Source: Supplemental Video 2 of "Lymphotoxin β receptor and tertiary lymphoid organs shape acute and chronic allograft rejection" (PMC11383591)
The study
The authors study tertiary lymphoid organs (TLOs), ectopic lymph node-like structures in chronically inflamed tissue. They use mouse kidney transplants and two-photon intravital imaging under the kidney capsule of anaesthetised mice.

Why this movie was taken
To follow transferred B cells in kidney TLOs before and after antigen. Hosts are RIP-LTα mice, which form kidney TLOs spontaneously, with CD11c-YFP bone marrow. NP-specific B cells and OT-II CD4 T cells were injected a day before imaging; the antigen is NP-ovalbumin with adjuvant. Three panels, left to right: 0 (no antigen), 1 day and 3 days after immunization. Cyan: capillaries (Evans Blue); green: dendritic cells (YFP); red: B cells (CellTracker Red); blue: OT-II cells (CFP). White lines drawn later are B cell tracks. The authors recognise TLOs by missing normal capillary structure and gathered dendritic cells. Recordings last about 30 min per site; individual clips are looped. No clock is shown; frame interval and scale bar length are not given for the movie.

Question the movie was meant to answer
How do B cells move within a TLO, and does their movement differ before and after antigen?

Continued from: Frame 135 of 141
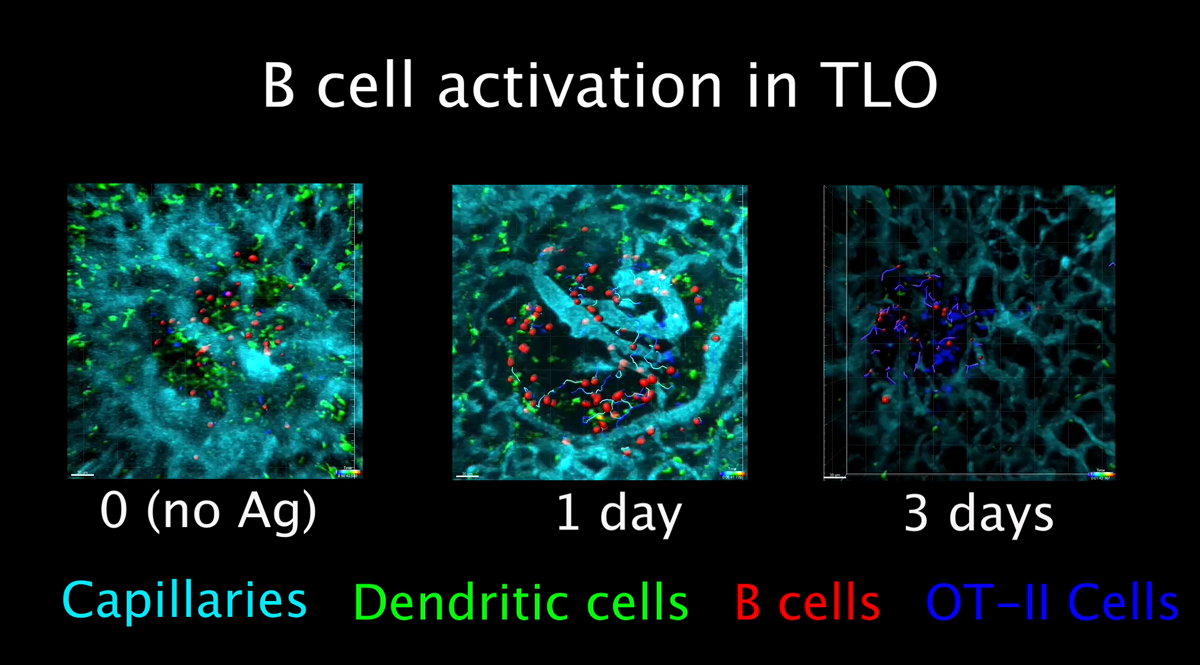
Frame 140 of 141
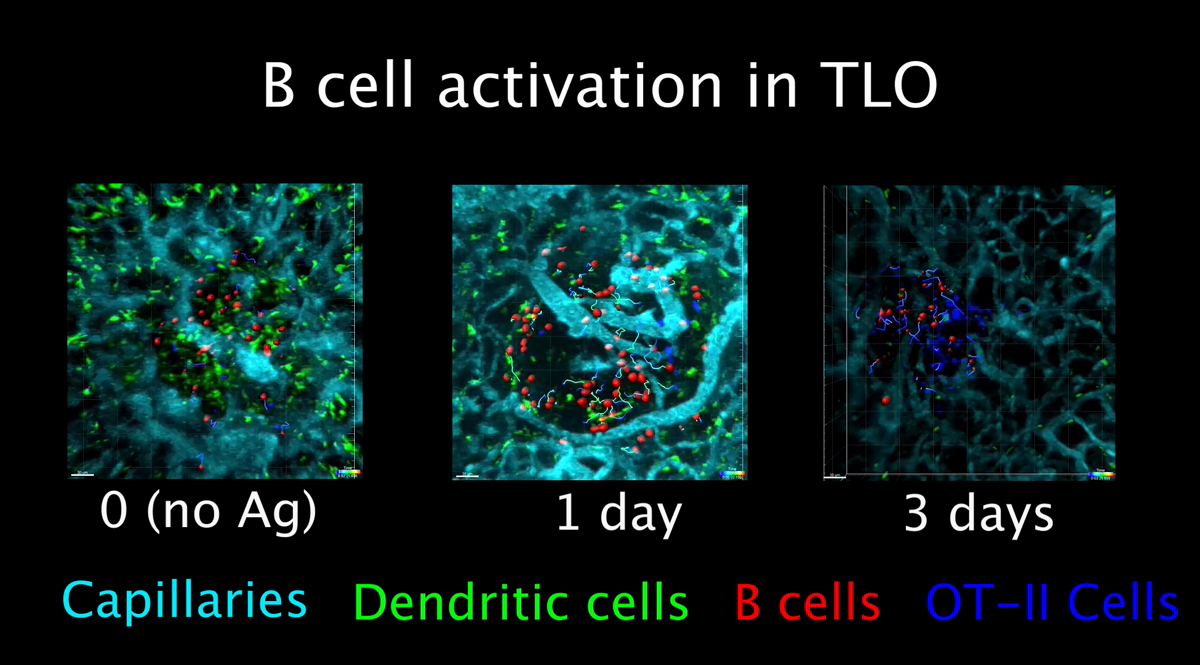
Without antigen, B cell behaviour still depends on position within the TLO. Core B cells keep their spacing among the dendritic cells, probably held by local chemokine or adhesion cues, while the upper-edge pair closes up and separates again, leaving a bent path. The lowest outlying B cell sets off away from the TLO; earlier loops showed this same trip turning back within a few minutes. The OT-II cell leaves the upper-pocket B cell at once, and another briefly overlaps a B cell at the TLO's side, consistent with scanning or depth overlap.

At 3 days, B cells keep turning beside the OT-II cluster while the rounded cell stays put. More B cells become visible again without a restart, whereas the OT-II core and capillaries stay dim. A permanent loss of signal cannot explain that; B cells probably crawl, or the focus shifts, in depth.

At 1 day, B cells advance slightly along the margin and lower pocket. The movie supports local searching within TLOs at all stages, quickest at 3 days, but as replay of single sites it cannot establish that antigen changes motility.

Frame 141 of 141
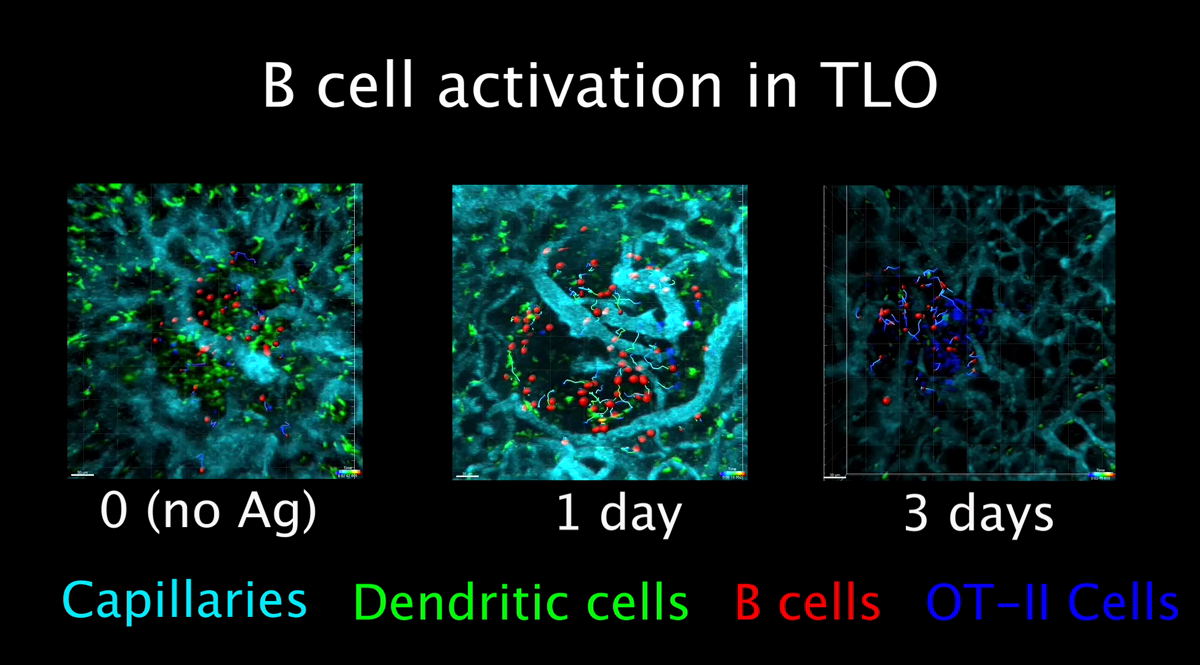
At 1 day, B cells are moving in short, separate steps within the TLO. A B cell beside OT-II cells at the wide vessel shifts only slightly and remains next to them; earlier loops show this association lasting minutes before the B cell leaves. At the vessel's edge, another B cell now overlaps an OT-II cell, which could be a contact or cells at different depths; nothing here shows passage through the vessel wall. Around the lower dendritic cells, B cells shift slightly while the pair at the pocket's base stays put.

Without antigen, core B cells still hold their spacing. The lowest outlying cell edges farther out, its trail pointing back toward the TLO. At 3 days, B cells keep their bent paths on the OT-II cluster's flank, and the rounded cell below stays arrested.

The movie therefore supports local B cell searching with uneven motility at all three stages, with faster movement at the sites imaged after antigen. Probable chemokine or stromal guidance remains untested, B cell activation cannot be read from movement, and one site per stage cannot show that antigen caused the difference.

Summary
Kidney TLOs hold transferred B cells in a local, moving population beside dendritic cells and helper T cells. Each stage is one clip of about 14 and a half minutes, looped; small clocks in the panels show frames 20 s apart without antigen, 16 s at 1 day and 21 s at 3 days.

Without antigen, B cells are already in the TLO (frame 1). Core cells barely travel, while edge and outlying cells crawl (frames 20 and 52); the lowest outlying cell moves out and comes back (frame 20).

One day after antigen, many B cells wind through the lower pocket, along its dendritic cell-lined margin and among wide vessels (frames 44 and 88). OT-II cells are few, but one B cell stays beside them for over four minutes (to about frame 41).

At 3 days, OT-II cells form a dense cluster, and nearly all B cells turn repeatedly along its flank and partly within it (frames 38 and 128).

Clip restarts at frames 44, 87 and 130 (3 days), 45, 89 and 133 (no antigen), and 56 and 111 (1 day) explain the abrupt changes; gradual dimming is probably mostly focal drift or signal loss.

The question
Partly answered. B cells crawl along bent, uneven paths, and most remain within or beside the TLO at every stage (frames 20, 44, 88 and 128).

Movement does differ between the sites shown. Over the first five to six minutes of each clip, median B cell speed is nearly twice as high at 1 day and about 3.5 times as high at 3 days as without antigen. That is roughly 4, 6 and 13 µm/min if the scale bars read 30 µm, as they appear to; naive follicular B cells average about 8 µm/min in lymph nodes (PMC9627044). About one B cell in six clearly travels without antigen, nearly half at 1 day, and almost all at 3 days. The drawn trails hide this, because they cover about two minutes at 3 days and about five and a half in the other panels.

That antigen causes the difference is not proven. Each stage is one site, the loops add no independent evidence, movement in depth is not seen, and cells fade from view, especially at 3 days. Activation and cognate B–T contact cannot be read from movement alone.

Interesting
At 1 day, a B cell stays against OT-II cells for over four minutes before leaving, and others crowd an OT-II cell at the vessel's edge (frames 24 to 55). These could be early B–T conjugates. I am fairly sure of the proximity, unsure of contact. Test: compare with NP-B cells given antigen not linked to ovalbumin, in three dimensions.

Without antigen, core B cells hold still while outlying cells wander and one returns (frames 20 and 52). Retention cues may be strongest centrally. I am fairly sure of the contrast and the return, unsure of the cause. Test: block CXCL13 or integrins during imaging and measure displacement against distance from the core.

At 3 days, one rounded B cell below the TLO stays arrested beside fast neighbours (frames 44 and 141). It could be antigen-engaged, dividing or dying. The arrest is clear, its cause unknown. B cells also seem to favour one flank of the OT-II cluster (frames 128 and 132), but OT-II cells extend through that flank in the companion movie of this site, so a lymph node-like T–B border is only a weak suggestion. Test: compare with non-NP-specific B cells, using calcium, cell-cycle and death reporters, and map CXCL13 and CCL21.

